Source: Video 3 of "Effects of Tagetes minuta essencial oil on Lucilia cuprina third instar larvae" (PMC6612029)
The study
The authors test an essential oil from the plant Tagetes minuta as a possible biopesticide against the Australian blowfly Lucilia cuprina. Groups of 20 third-instar larvae (L3) are put in glass vials on filter paper (12.56 cm²) impregnated with 0.2 mL of oil dissolved in acetone, at about 27 °C and 70% relative humidity, and examined at 6, 24 and 48 h.

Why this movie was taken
It shows the control group, exposed to acetone only (no oil), 48 h after the start of exposure; animals treated with oil are filmed separately. It is a single view through a stereomicroscope, seen as a bright circle on black. No stain or fluorescent marker is mentioned; colours appear to be those of the animals themselves. Frame interval, playback speed and scale are not given, nor whether the dish or camera was moved during filming.

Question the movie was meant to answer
What are the body surface, colour, movement and developmental state of the solvent-only animals at this time point?

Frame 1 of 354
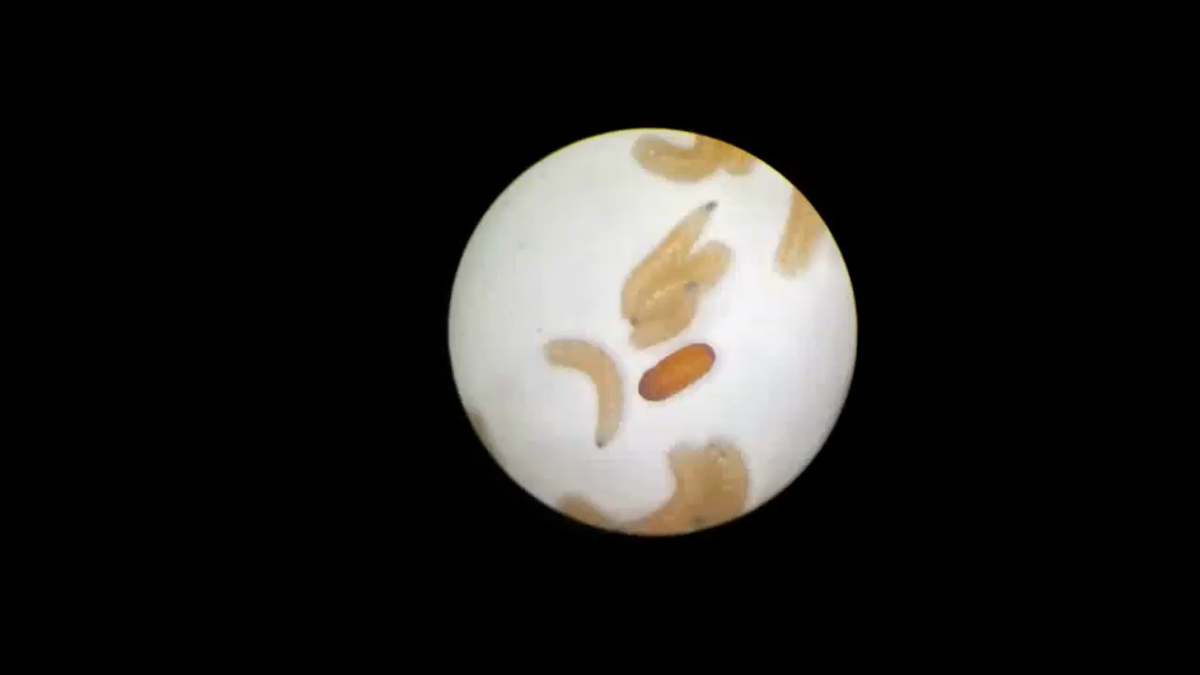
These are blowfly maggots at the end of larval life, and the control asks what they look like after 48 h with acetone alone. A third-instar larva is a soft cuticular tube over segmental muscles, which squeeze its haemolymph to bend and drive the body. The dark point on several tapered heads is probably the sclerotised mouth hooks and pharyngeal skeleton showing through translucent tissue. In flies generally, once feeding stops, a pulse of 20-hydroxyecdysone makes the larva shorten, and its last cuticle is cross-linked by oxidised catecholamines into a hard puparium, inside which the pupa later forms.

The group is straddling that transition. Most animals remain pale and elongated, and their surfaces look evenly coloured, without obvious dark patches that might suggest injury or melanisation, although this first frame is too coarse to show fine texture. One animal has already pupariated: it is a short, round-ended barrel with a tanned wall, darker at the ends, perhaps because tanning is incomplete or the light path is longer there. So acetone has not prevented at least one animal from pupariating, and staggered timing among siblings would be ordinary. The bent, plump larvae look turgid and probably alive, but one frame cannot show movement; the coming frames should test that.

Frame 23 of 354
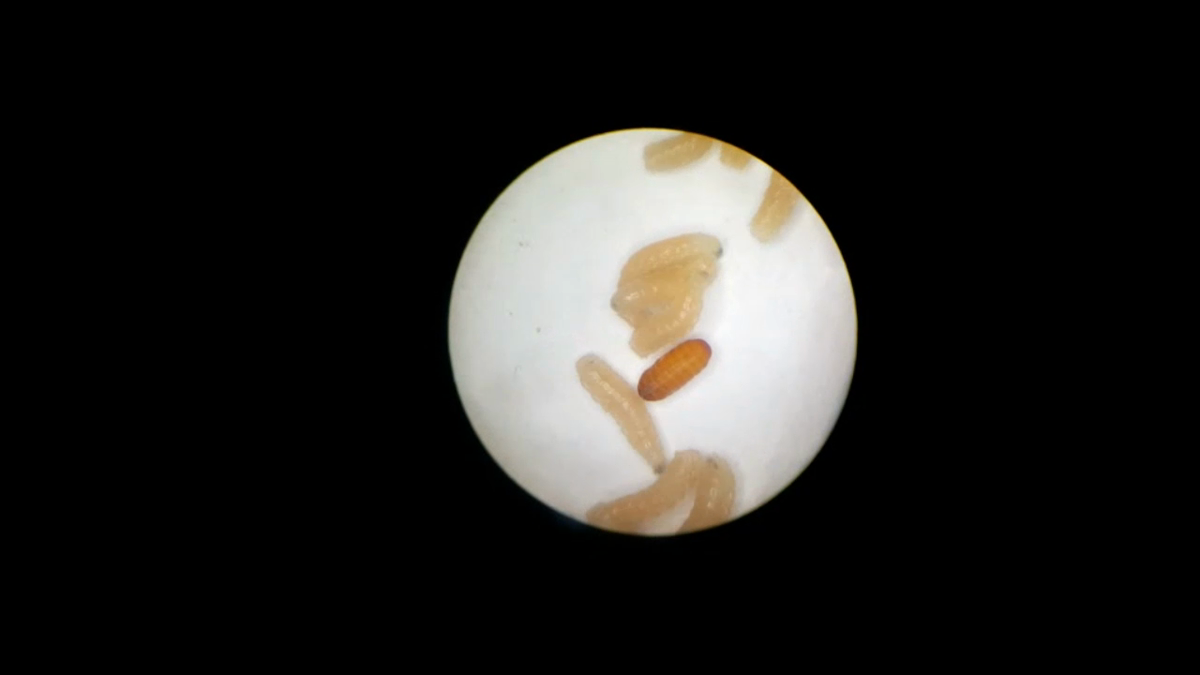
The solvent-only larvae are alive and have working neuromuscular control: while the puparium stays in its place, the larva beside it straightens, stretches its narrow head end from blunt to pointed, and brings its rear along until the head meets a neighbour. This is crawling, not drift of the dish. In fly maggots generally, waves of segmental muscle contraction start at the rear and work against haemolymph pressure to extend the head, and the mouth hooks anchor it while the next wave draws up the rear (PMC9076836); the hooks' grip is not resolved here. The dark tip leads, which supports reading it as the mouthparts.

In the cluster above, one larva swings its head across a companion, reaches out alongside the puparium, then returns to the group, probably probing by touch and smell.

The puparium rocks by several degrees as larvae brush past but does not deform, as expected of a hardened case. It keeps faint rings, the segment borders of the larval cuticle it was made from.

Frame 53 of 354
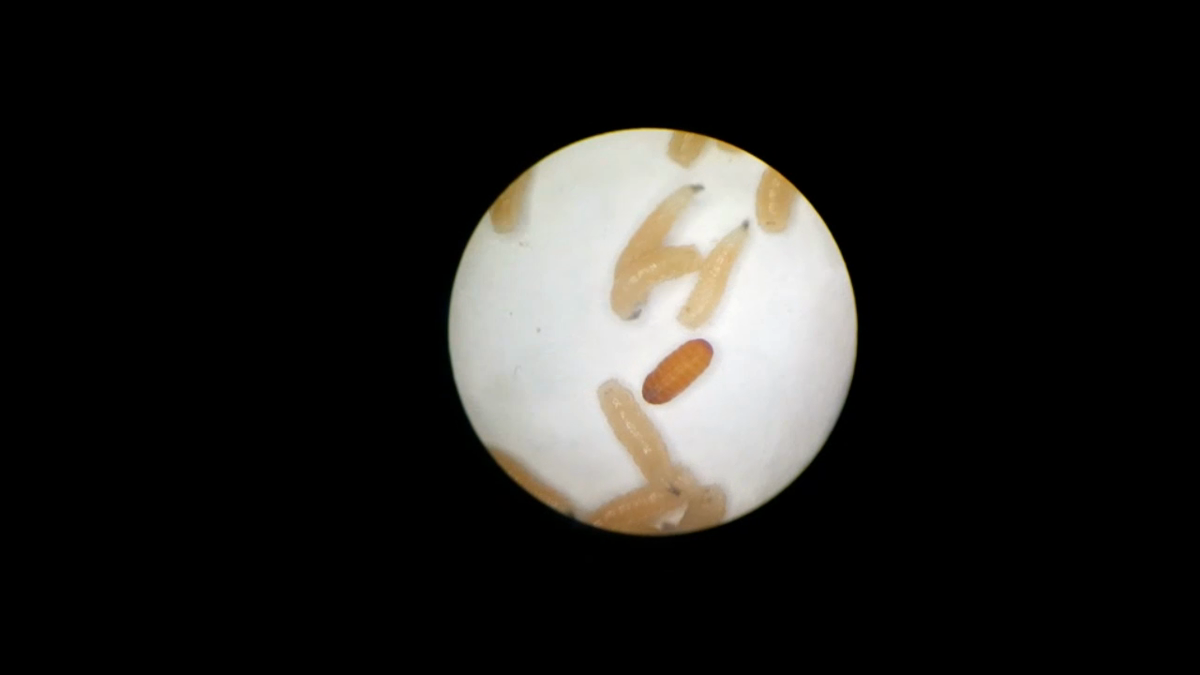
The larvae move by the usual maggot crawl, and their head ends work as hydraulic probes. In the cluster, the larva nearest the puparium peels away, thrusts out a narrow, translucent head with its dark mouthpart skeleton foremost, and advances with its blunt rear following. Its companions repeatedly pull in and extend their heads in opposite directions. The larva beside the puparium shortens until its front is blunt, then stretches again and lays its head over a neighbour. Probably, contraction of body-wall muscles, which in fly maggots include longitudinal and transverse fibres (PMC9076836), squeezes haemolymph forward to push out the head, and the longitudinal ones then shorten the body, in a sequence set by central motor circuits. More larvae enter the view while marks on the dish stay fixed, so this is real locomotion.

Small brown spots on some blunt rear ends are probably the posterior spiracles, the main breathing openings. The opaque trunks probably reflect fat body, the reserve for metamorphosis.

The puparium pivots by up to about 17°, without changing shape; jostling larvae probably pushed it.

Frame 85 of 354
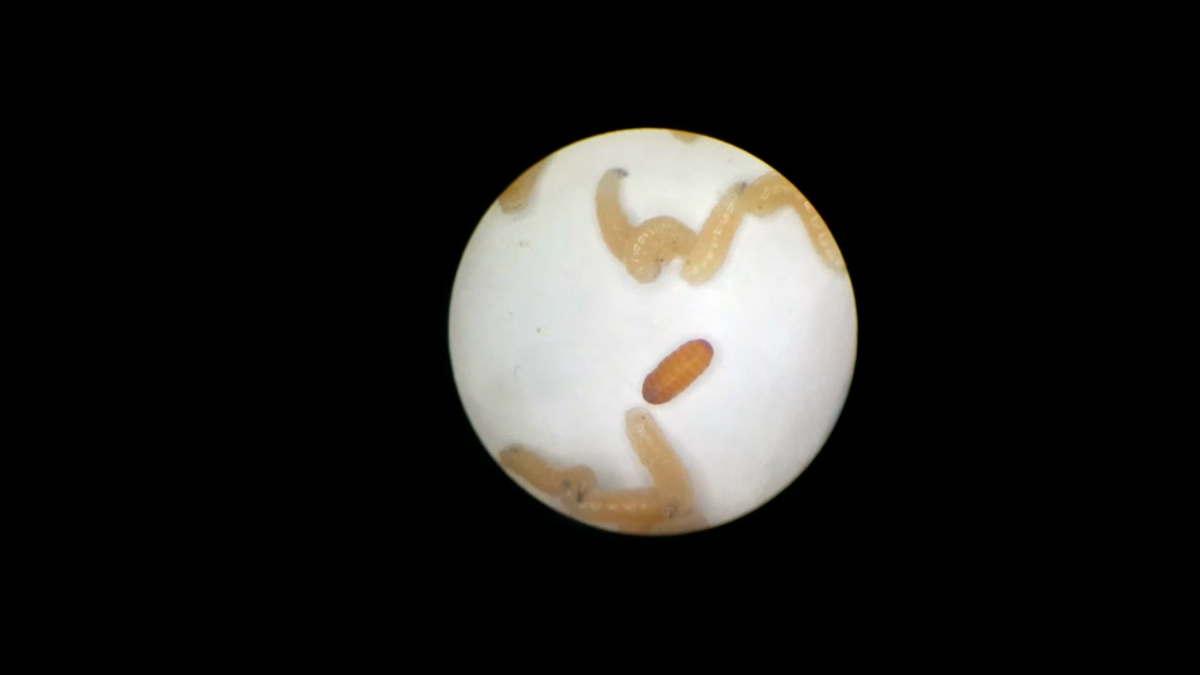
The clustered larvae are now mainly probing and steering, with little net travel. One swings its extended head through a wide arc and then shortens and hooks it back, while its trunk stays near the others. Its companion first thrusts its head into a sharp point, then retracts it and curls into a tight arch. Longitudinal muscles probably contract more on the inner side of each bend, while pressurised haemolymph keeps the body firm. In *Drosophila* larvae, similar head sweeps sample the surroundings before a turn; here contact may be the main cue.

A third larva stretches its head onto a neighbour's rear and stays against it. Two brown spots on that blunt rear strengthen the reading of paired posterior spiracles.

The larva beside the puparium bends and shifts its rear close to it, yet the case holds its position and shape. No other visible larva shortens lastingly or tans.

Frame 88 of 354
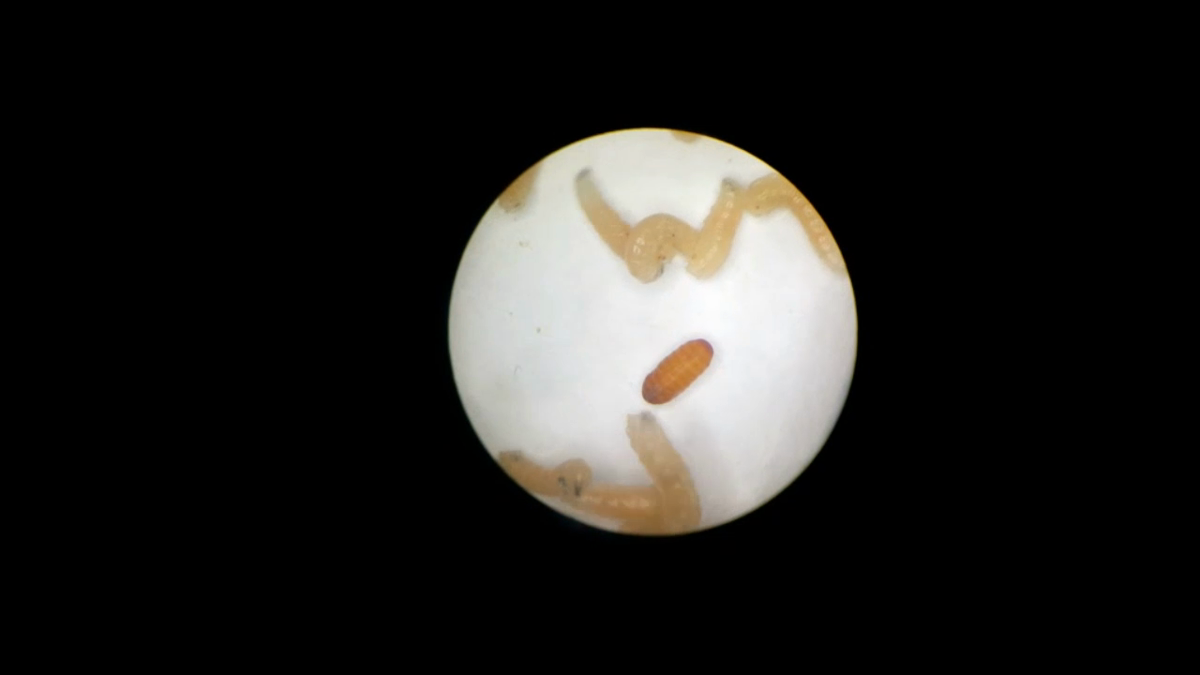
A second larva is climbing over the one beside the puparium, using its companion's body as a surface to crawl on. Its dark-tipped head first lies partway along that trunk, then reaches forward until the mouthparts lie at the blunt end facing the puparium; a repeated frame makes it seem to pause between. The head is blurred and casts a shadow on the dish, so it is probably raised above the focal plane. Haemolymph pressure probably stiffens the front segments enough to hold them up, much like an inflated tube. The larva underneath barely changes posture, which suggests it tolerates the contact. The dark spot seen travelling along its trunk belongs to the climber and is not a lesion.

In the cluster, one larva unhooks its head and straightens it outward, while its neighbour shortens slightly and draws its head back from the rear it had been touching; the arched larva stays curled. The puparium is undisturbed.

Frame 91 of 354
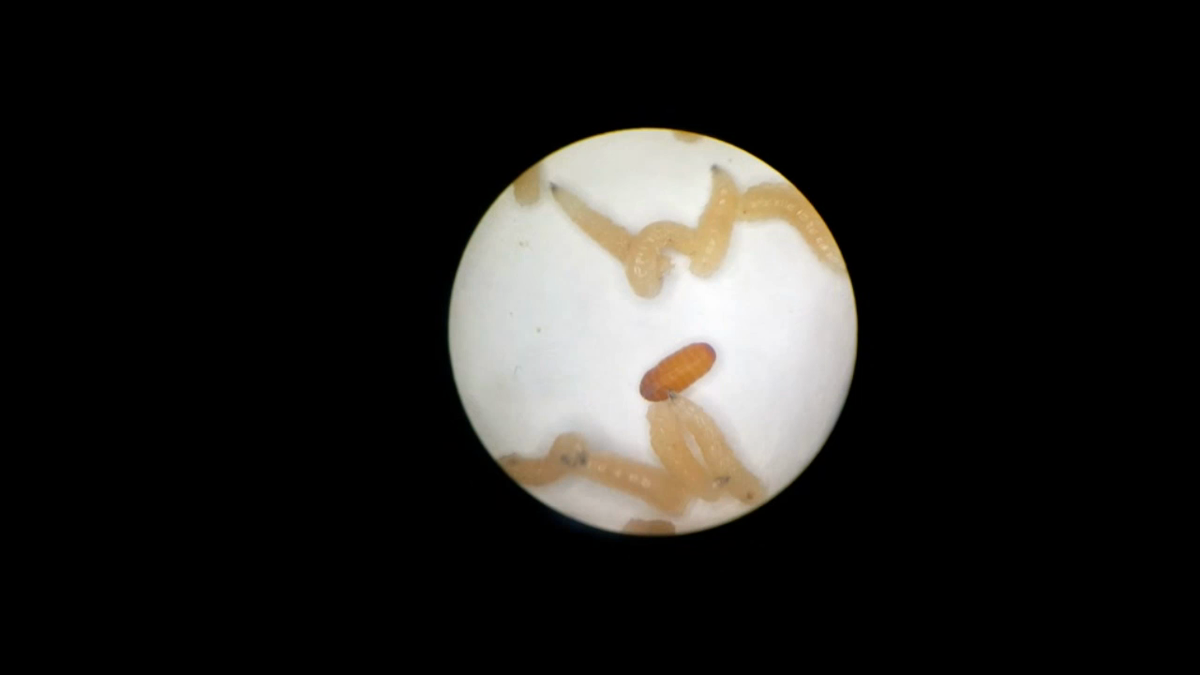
The climbing larva has crossed its companion and slid down beside it, bringing its rear up behind and resting its head against the puparium. Its front first narrows into a translucent snout over the case's edge, then the dark mouthparts press the flank near one end. As its body comes into focus and a gap opens between the two trunks, it is probably settling onto the dish.

The puparium tilts slightly during this contact but keeps its shape, so jostling by larvae now has direct support as the cause of its turning. The head is probably probing an obstacle; nothing shows it feeding on or damaging the case.

In the cluster, one larva swings its head outward and stretches it from blunt to a fine point, while another lifts its head off the neighbouring rear and extends it. The arched larva pushes its bend outward. Several solvent-only animals thus extend and steer at once, with no new tanning or barrel-shaped shortening.

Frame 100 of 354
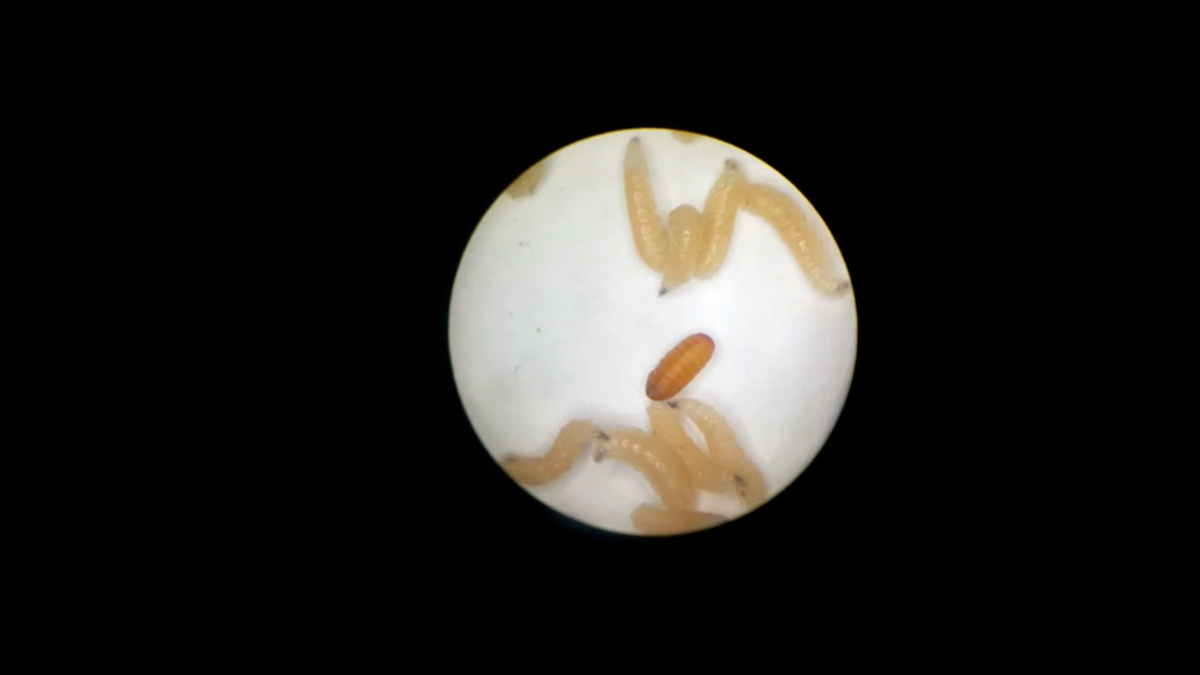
The arched larva gives up its arch and pushes its head outward, so its tight posture was a reversible contraction, not a fixed or damaged state. Its arch first shortens into a stubby trunk with its head hidden, then a dark-tipped snout pushes out from the end nearest the puparium; repeated frames here make such steps look more sudden than they were. Longitudinal muscles probably shorten and bend the trunk, and as they relax, haemolymph pressed forward everts the front segments. That short shape might suggest pupariation, but the re-extension and pale cuticle argue against it; overlap or tilt could exaggerate the shortness.

Its neighbour sweeps a stretched head round until the two trunks lie close. Near the rim, another larva pushes a blurred, probably raised head over its companions, swings it aside and withdraws it from view.

The climber at first still presses the puparium's flank, then draws its mouthparts back and bends its head toward its companion's blunt end. The case turns a little further while pressed, then swings back by nearly 20° as contact eases, keeping its shape, so its movement still looks passive.

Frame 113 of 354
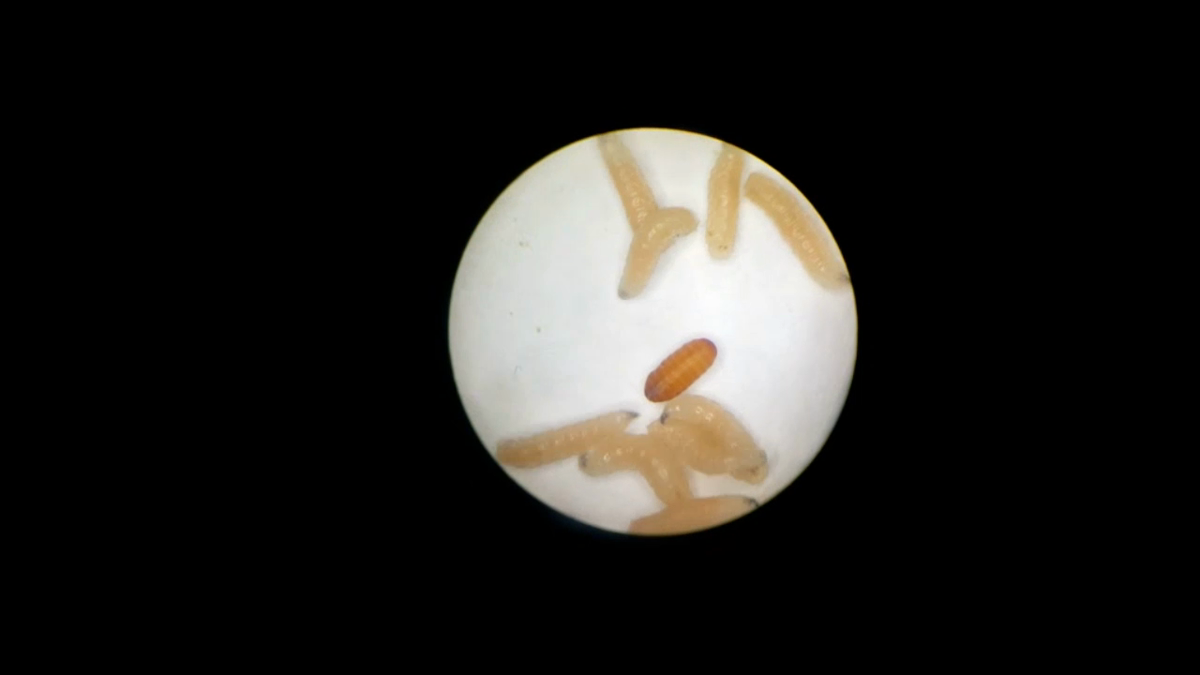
The larvae are crawling and steering by shortening and re-extending, and the two beside the puparium now lie head to tail. The climber moves its mouthparts from the puparium's side onto its companion's blunt rear, and as its trunk thickens and arches, the gap between the bodies closes. Longitudinal muscles probably shorten it while trapped haemolymph widens the body. The companion's dark mouthparts slide over the climber's brown-spotted rear, perhaps as contact probing; neither cuticle is visibly damaged.

The bent larva to their side keeps its head over its neighbour, then abruptly straightens and lays a pointed snout toward the pair, as if stored pressure is released when its bend relaxes.

In the upper cluster, one larva narrows its front, pushes it out of view and pulls its rear after it, exposing two brown dots that fit paired posterior spiracles. The formerly arched larva retracts its snout, then extends it toward the puparium side. The puparium barely shifts, and no larva newly tans.

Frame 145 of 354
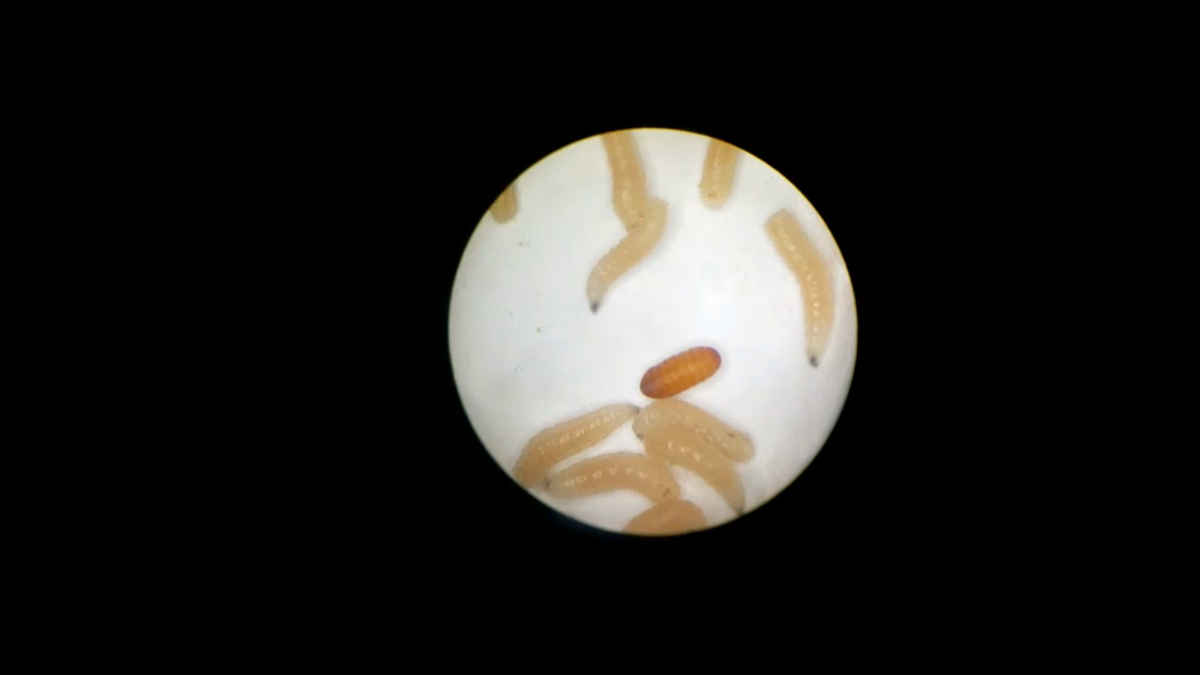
The head-to-tail pair separates by steering, with each front end moving while the rears travel less. The companion drives its dark mouthparts past the climber's brown-spotted rear, then swings its head away until the trunks form an open V. The exposed rear shows no obvious wound, which favours contact probing over biting. The climber meanwhile lifts its mouthparts off its companion, extends them toward the third larva's head, then retracts into a broad, blunt front. Retractor muscles probably pull the mouthpart skeleton back inside the pressurised front segments.

The puparium stays still through most of this, then at the end turns by about 18° as the climber's front thickens against it, again without deforming, so the push is probably passive.

Near the rim, another larva stretches, turns its head inward and brings its rear along, completing real forward travel. The formerly arched larva straightens while its rear stays beside its neighbour. Varied, coordinated movement thus persists after acetone exposure, with no new tanning.

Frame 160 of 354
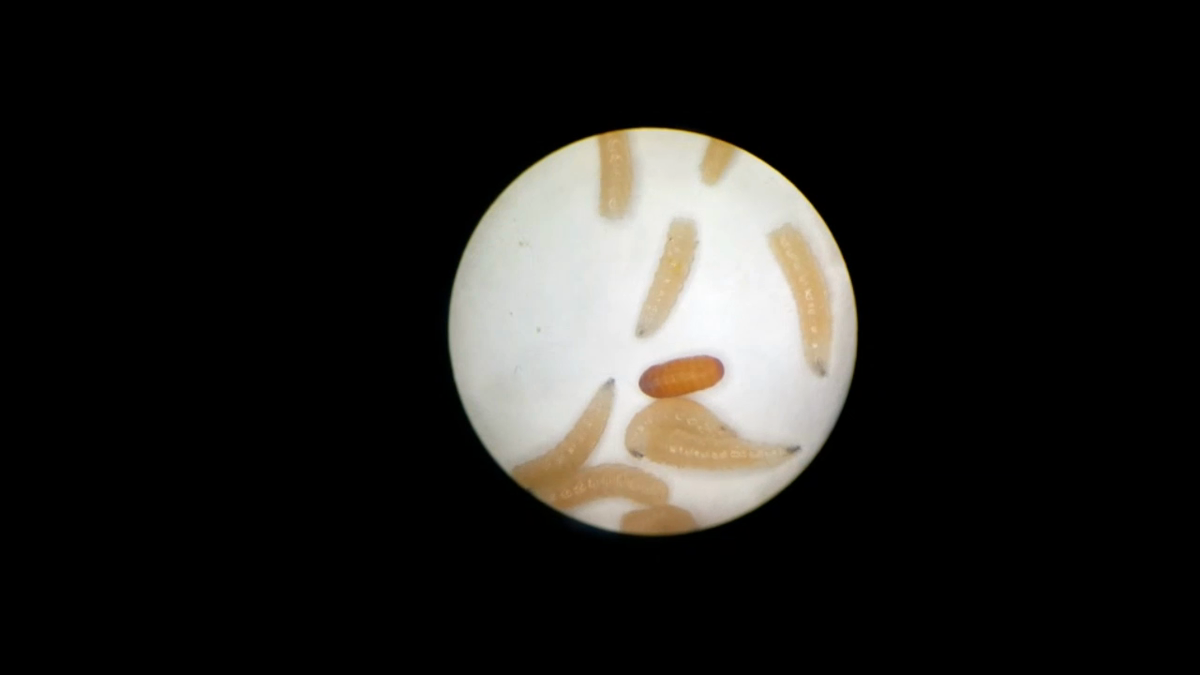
The formerly arched larva breaks contact with its neighbour in a full crawl step. It first pulls its mouthparts in until the front is blunt, hooks the head sharply sideways, then straightens toward the puparium as its rear comes free. The late release probably reflects longitudinal muscles shortening the trunk to draw up the rear, before pressurised haemolymph re-extends the front; a repeated frame falls at that moment, so its speed cannot be read. The scalloped flanks then show the segmental folding of a soft cuticle, not a hardening one. A yellowish patch in mid-trunk may be gut or another internal organ showing through; it does not look like surface tanning.

Beside the puparium, the companion sweeps its head outward, closing the open V against the climber. The third larva swings its head away just as the climber thrusts out a pointed snout, perhaps a response to touch. The climber then curls that snout back toward its companion's rear. The puparium turns slightly without deforming, and no other animal pupariates.

